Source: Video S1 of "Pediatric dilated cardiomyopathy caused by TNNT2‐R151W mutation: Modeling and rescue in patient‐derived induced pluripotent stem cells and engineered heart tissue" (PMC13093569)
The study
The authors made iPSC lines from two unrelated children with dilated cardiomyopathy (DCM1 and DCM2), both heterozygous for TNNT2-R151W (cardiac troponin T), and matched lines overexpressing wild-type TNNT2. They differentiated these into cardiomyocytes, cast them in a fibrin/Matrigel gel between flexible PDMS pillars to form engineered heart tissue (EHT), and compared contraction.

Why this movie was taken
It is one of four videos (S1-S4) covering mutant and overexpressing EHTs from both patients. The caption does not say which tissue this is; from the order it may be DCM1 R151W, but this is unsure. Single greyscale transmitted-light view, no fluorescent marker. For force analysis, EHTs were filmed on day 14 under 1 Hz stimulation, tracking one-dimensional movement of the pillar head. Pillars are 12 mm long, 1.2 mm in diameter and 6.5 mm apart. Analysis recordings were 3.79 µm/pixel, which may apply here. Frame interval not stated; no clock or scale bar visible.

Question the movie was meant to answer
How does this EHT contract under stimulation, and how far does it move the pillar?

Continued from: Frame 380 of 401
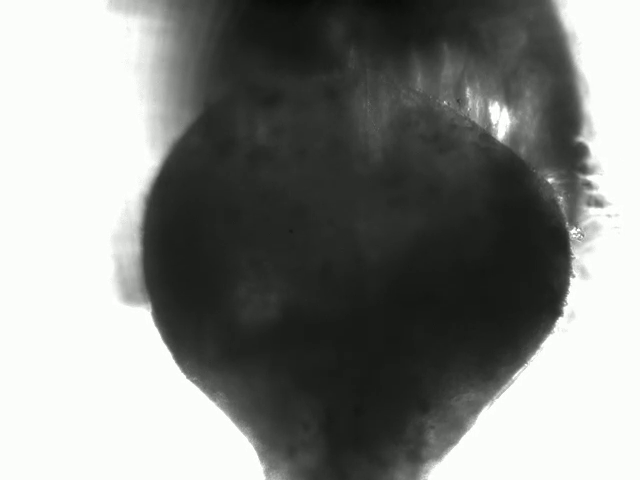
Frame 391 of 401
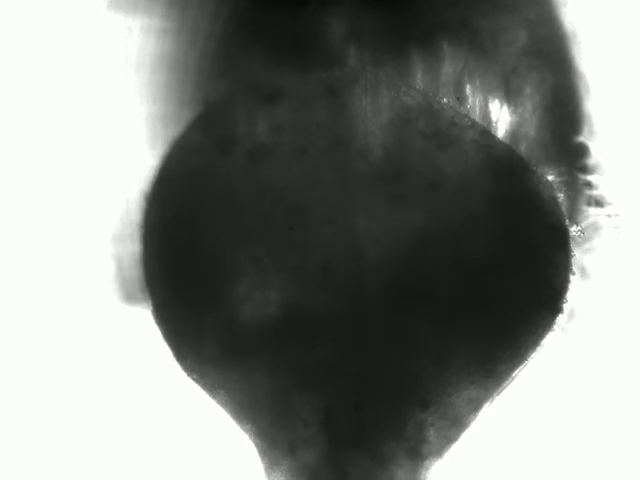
The heart muscle reaches the top of this twitch, crests briefly, and is caught most of the way through giving the pillar back. The dark spot in the bulb and the flank granules move another 4-5 µm toward the neck by about frame 384, for a peak near 22 µm (at the assumed scale), matching earlier beats. They ease back by about 386, then recoil faster, leaving roughly 8 µm at 391, so the pillar is probably still partly bent.

This is about 14 frames after onset and falls between 270, where about 10 µm remained one frame earlier in its beat, and 312 and 353, where 4-5 µm remained one or two frames later. All four points fit one steep relaxation curve. Here, falling calcium has probably cut the number of attached crossbridges enough that the pillar's spring is winning, while some still resist it. The flank near the neck is straightening again as the load falls.

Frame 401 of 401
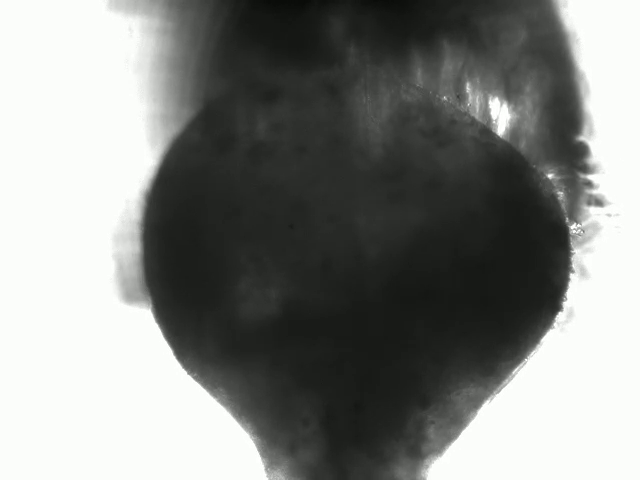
The heart muscle lets the pillar take back the rest of this twitch and ends the movie in diastole. The dark spot in the bulb and the flank granules recoil by most of the remaining 8 µm (at the assumed scale) by frames 394-396, then ease back by barely 1 µm through 401, and the flank has regained its resting line. Settling about 20 frames after onset matches earlier beats, so calcium removal and crossbridge detachment probably still keep pace.

Across the movie the tissue contracts every 40 frames and carries its surface about 22 µm, without visible fatigue or extra beats, and with no more than about 2 µm of shift in its resting position. If the scale holds and the far pillar bends equally, the strip shortens by about 45 µm, or 0.7% of the 6.5 mm pillar spacing. A flexible pillar bends in proportion to the pull, so such small travel points to a modest force unless these pillars are unusually stiff.

This steady rhythm fits 1 Hz pacing, but the stimulus is unseen. Whether the pull is weakened by R151W needs the known genotype, pillar stiffness and matched control.

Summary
Human iPSC-cardiomyocytes in a compacted gel pull as one muscle strip on flexible pillars. Each activation probably releases calcium, troponin–tropomyosin frees actin, and myosin bends the pillar. As calcium falls, crossbridges detach and the pillar re-stretches the tissue. None of these molecular steps is imaged.

The muscle gives ten twitches, starting near frames 17, 57, 97, 137, 177, 217, 257, 297, 337 and 377 and peaking at 24, 64, 104 and so on to 384. The whole movie lasts about 10 s if pacing is 1 Hz. In each beat the bulb moves toward the neck for about eight frames, fastest early at about 4 µm per frame. It crests briefly, recoils most steeply around 11-15 frames after onset, and settles by about frame 20. The other half of each cycle is diastole. Peak travel stays within about 2-3%, without extra beats or fatigue, while the resting position creeps about 2 µm toward the neck. In later beats some frames repeat or jump, which mimics irregular timing within a beat but not between beats.

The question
Partly answered. The tissue contracts every 40 frames to within a frame, as expected under 1 Hz pacing, though neither stimulus nor clock is visible. Two of the paper's other three movies show the same 40-frame cycle, which strengthens the case; in the third the cycle varies from 33 to 37 frames. The bulb travels about 22 µm if 3.79 µm/pixel applies (peaks at 24, 144, 264 and 384; rest by 41, 156, 284 and 401). That scale makes the bulb about 1.6 mm wide, plausible around a 1.2 mm pillar. The pillar head is hidden, so this is only a proxy for its displacement. Force needs pillar stiffness and attachment height. If scale and pillars match, tissues in Videos 2 and 4 move about nine and six times further, and the one in Video 3 less than half as far. That makes this a weakly pulling tissue. It would fit mutant and overexpressing tissues alternating in order, but genotypes are not shown, so any effect of R151W remains unproven here.

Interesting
First, the bulb is towed almost without changing width, and the neck travels nearly as far as the bulb, so little of the shortening happens in view. The flank near the neck bows by only about 2 µm more at each peak and straightens in diastole. Cells around the pillar may be poorly aligned or weakly contractile, with most shortening between the pillars. Fairly sure of the motion, unsure of the cause; strain mapping of the whole strip and sarcomere staining would test it.

Second, recoil starts gently and then steepens. Stored pillar energy and stretch-accelerated detachment, which is seen in relaxing rat heart muscle (PMC10911597), may speed relaxation as crossbridges dwindle, or calcium decay alone may set the shape. Fairly sure of the pattern, unsure of the mechanism; calcium imaging with force on softer and stiffer pillars would separate these.

Third, peak travel is small but steady, with no big–small alternation, so calcium cycling probably keeps up and any weakness lies more in how much force each beat makes than in its rhythm. In mice the troponin T mutation R141W desensitises the filament to calcium yet also slows calcium decline (PMC5147943), so a defect could still be hidden by the long rest. Fairly sure for this rate only; faster pacing, pauses and isoproterenol in matched lines would probe the reserve.

